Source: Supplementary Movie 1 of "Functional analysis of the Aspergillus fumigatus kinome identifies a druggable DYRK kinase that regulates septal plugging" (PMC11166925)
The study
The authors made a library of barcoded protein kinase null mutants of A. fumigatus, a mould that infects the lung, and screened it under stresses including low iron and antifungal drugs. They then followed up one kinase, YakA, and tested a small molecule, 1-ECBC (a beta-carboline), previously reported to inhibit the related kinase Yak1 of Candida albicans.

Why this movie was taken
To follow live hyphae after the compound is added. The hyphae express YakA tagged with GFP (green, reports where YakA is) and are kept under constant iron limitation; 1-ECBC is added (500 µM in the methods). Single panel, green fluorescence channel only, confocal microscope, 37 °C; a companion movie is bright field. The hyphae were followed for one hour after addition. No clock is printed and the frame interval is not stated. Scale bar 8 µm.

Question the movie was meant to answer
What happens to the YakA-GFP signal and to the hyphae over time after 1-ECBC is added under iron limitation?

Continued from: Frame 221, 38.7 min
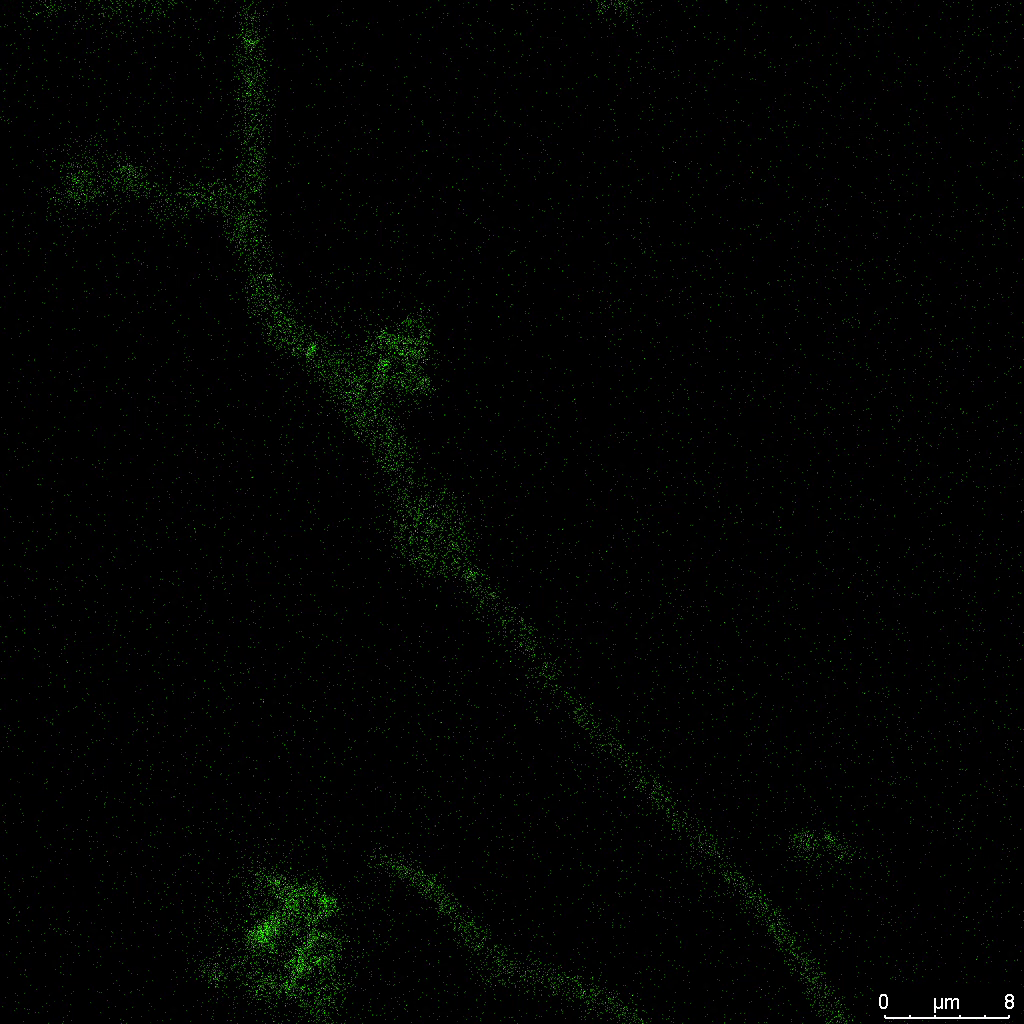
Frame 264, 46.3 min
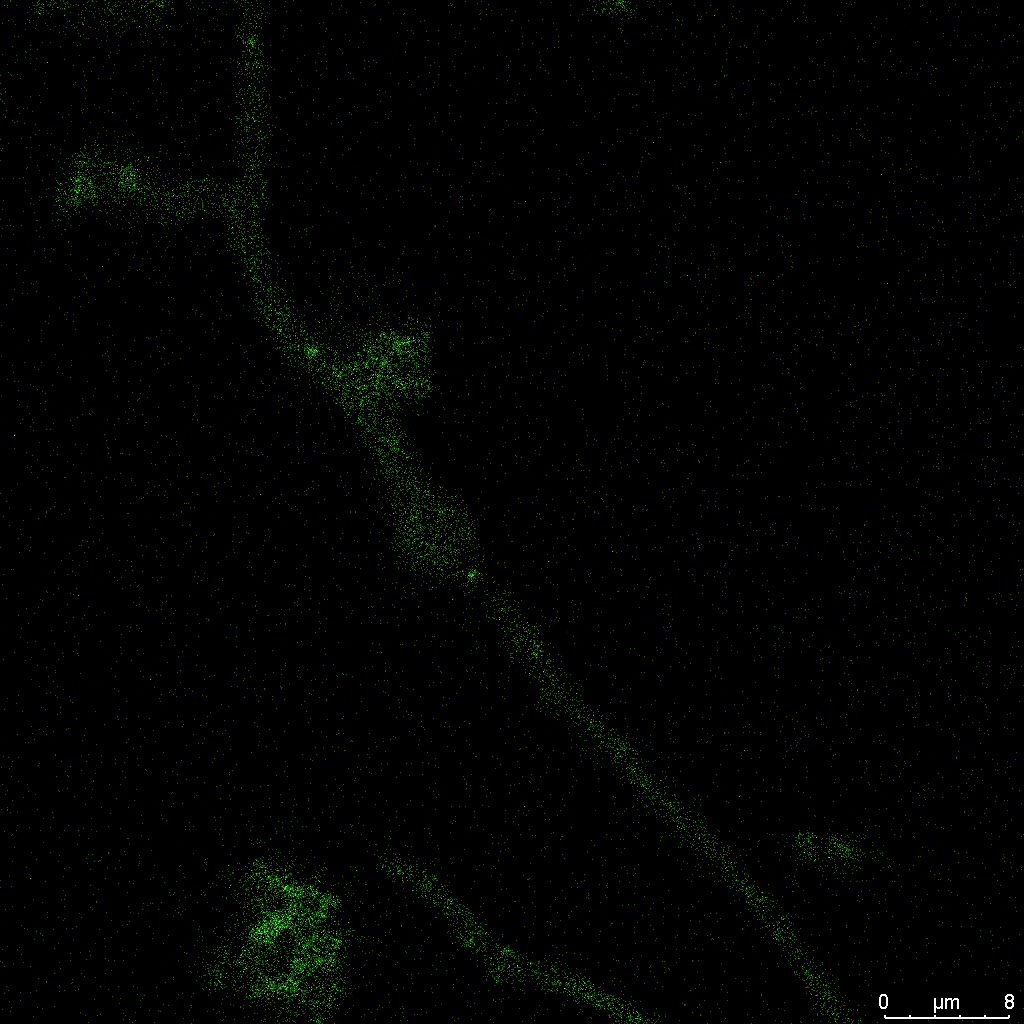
The thin hypha expands a vacuole right against the neck site, and the cytoplasm carrying YakA is pushed out of that stretch. In the companion bright-field movie the small compartment beside the neck rounds up to about 1.5 µm by 41-42 minutes and is roughly 2.5 µm long now. Over the same minutes the YakA signal just beyond the neck falls by about half relative to the hypha further along. A focus shift would not produce a rounded, sharp-edged gap that grows steadily. Iron starvation or the age of this compartment could drive vacuole growth, and nothing here ties it to 1-ECBC.

The neck site itself stays put and is modestly brighter from about 42 minutes, though some of its clarity comes from the emptier background beside it. The branch-side focus also brightens modestly at about 42-44 minutes and then eases. Both are seen together through most of the interval, which supports YakA held stably at septal pores. YakA at a pore does not show that the pore is plugged.

The cytoplasmic pool persists elsewhere, and the neighbour's tip has not advanced, so extension still looks arrested.

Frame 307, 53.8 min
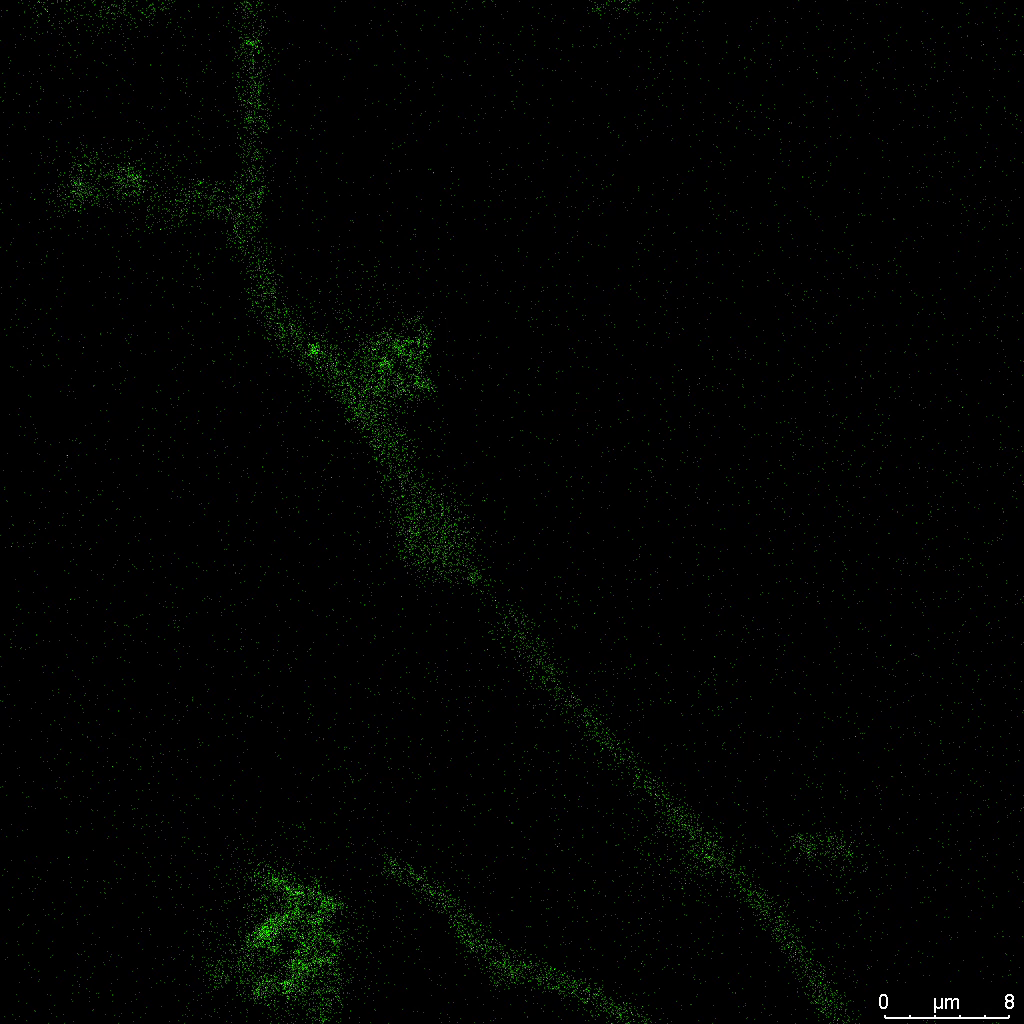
The hypha goes on holding YakA at its fixed sites while the vacuole beyond the neck keeps enlarging. It is now about 3 µm long in the companion bright-field movie, lying directly against the neck site, and the YakA signal in that stretch is roughly half that of the hypha further along. The signal there flickers up a little at about 53 minutes, but the vacuole is still present, so the cytoplasm has not refilled it.

The branch-side focus is visible in its old place throughout. The neck site peaks at about 51.4 minutes and has now faded, which brings it back to about its level at the start of the movie. Its earlier gain was therefore temporary, and neither site shows lasting YakA accumulation. The upper site and the neighbour's end are clearer now, so a focus change probably contributes.

Another loose clump drifts in at about 48-49 minutes and comes to rest beside the lower hypha, adding a hazy signal there that is not YakA recruitment.

The neighbour's tip still has not advanced, and neither hypha visibly empties, so growth appears arrested without gross lysis. The cause remains open.

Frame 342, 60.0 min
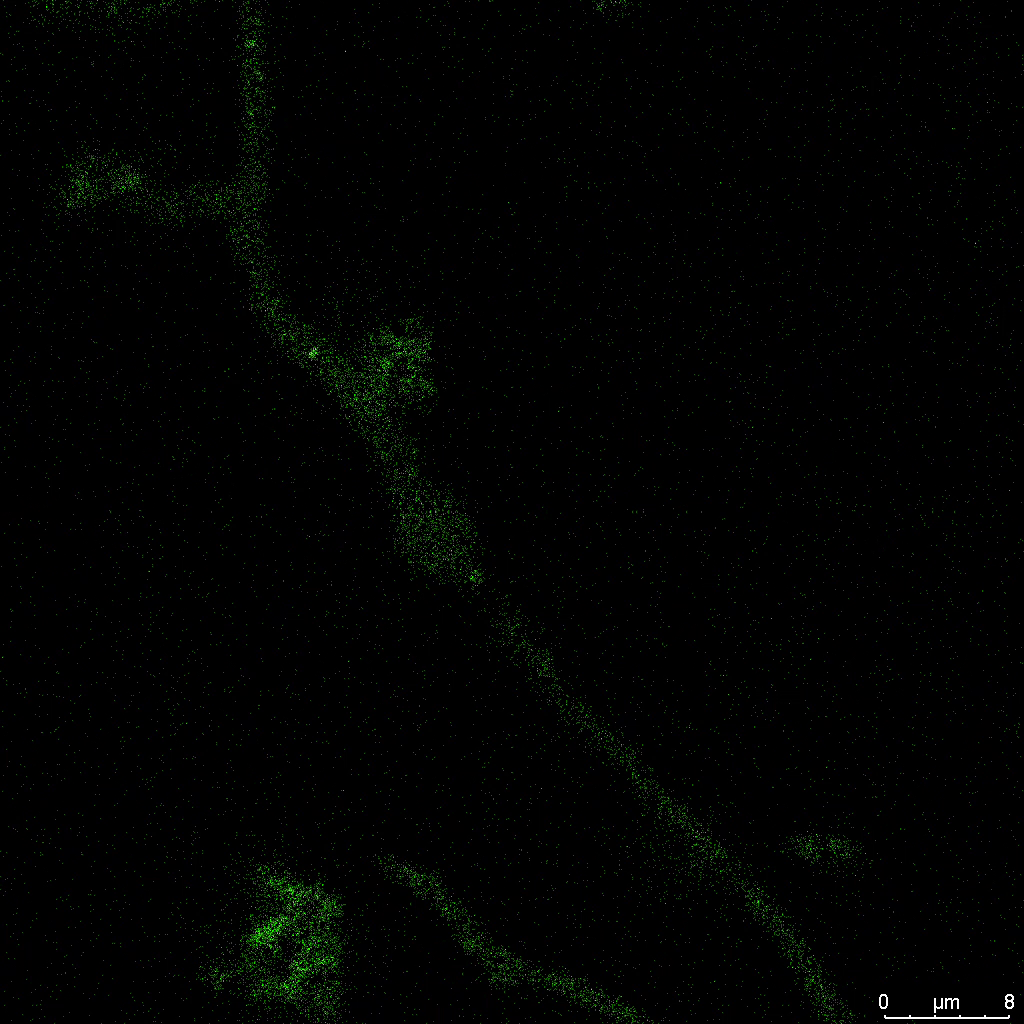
The hypha ends the hour still holding YakA at fixed sites within a persistent cytoplasmic pool. The branch-side focus never leaves its place, and the upper site recurs on its cross-wall. The neck site is back within about a minute and recurs through most of the interval, including now, so its fading in the last note was not release. The gap in YakA signal just beyond it remains, because the companion bright-field movie still shows a vacuole about 3 µm long filling that stretch.

Compared with the first minutes, the branch-side and neck foci are about as strong as they were. YakA already at probable septal pores has been retained through an hour of 1-ECBC, with no lasting gain or loss. Because it was there from the start, the movie cannot show whether the compound would stop YakA from reaching a septum in the first place. It also shows nothing about pore plugging or cytoplasmic flow.

The neighbour's domed tip has not measurably advanced in an hour, and neither hypha bursts or empties. Extension therefore looks arrested. An untreated, iron-limited control would be needed to credit 1-ECBC with this.

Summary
Hyphae grow at their tips, and septal pores link their compartments. YakA, a DYRK-family kinase, probably connects nutrient stress to growth and septal behaviour. Under iron limitation plus 1-ECBC, the hypha kept a dim cytoplasmic pool of YakA-GFP throughout, with a small share at three fixed foci: between the side branch and the swelling, at the swelling's neck, and high in the upper hypha. All three were present at 0 min and recurred to 60 min. The companion bright-field movie shows a clear cross-wall at the upper focus and fainter bands at the other two, so they are probably septal pores. Their flicker, including a dip at about 7-9 min and a loss at 30.8 min, mostly follows focus. A vacuole grew against the neck site from about 38 min and pushed YakA-bearing cytoplasm out of that stretch. Granular clumps drifted in by 2.3, 16.5, 26 and 49 min; they are probably precipitated compound. Neither hypha burst or emptied, and the neighbouring tip did not measurably advance in an hour.

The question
After 1-ECBC is added, YakA-GFP that is already at its fixed sites stays there. The branch-side and neck foci are about as strong at the end as in the first minutes, with no lasting gain or loss, as comparison of 0-2.3 min with 54-60 min shows. The authors' legend likewise says that the compound does not remove YakA once it has localised and that the hyphae remain intact. Because the foci precede any visible response, this movie cannot test whether 1-ECBC prevents YakA from reaching septa. The neighbour's end is a true tip and stays in place, and the side branch keeps its rounded tip beneath a clump, so extension looks arrested. Iron scarcity alone could do this, and there is no untreated, iron-limited control. Pore plugging and cytoplasmic flow are not shown.

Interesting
1. The branch-side focus is compact, centred and slightly elongated across the hypha at 31.1 min (about 0.7 by 0.5 µm), and the three sites lie roughly 17-20 µm apart. YakA may therefore sit at the pore rather than along the whole septum. I am moderately confident. Calcofluor white and a tagged Woronin-body or pore protein, imaged as z-stacks, would test this.

2. No nuclei stand out in YakA-GFP at any time. In budding yeast, Yak1 can enter the nucleus under stress, so YakA may act mainly outside it here. Confidence is low because the signal is so dim; a nuclear marker and brighter detection would help.

3. The vacuole beyond the neck grows to about 3 µm while YakA persists at the septum beside it. The compartment may be responding to starvation or ageing, and the two sides of this septum may be behaving differently. Whether the pore is open is unknown; a vacuole dye plus photobleaching or a photoconvertible cytoplasmic protein on one side, with and without 1-ECBC, would show whether the compartments still exchange contents.

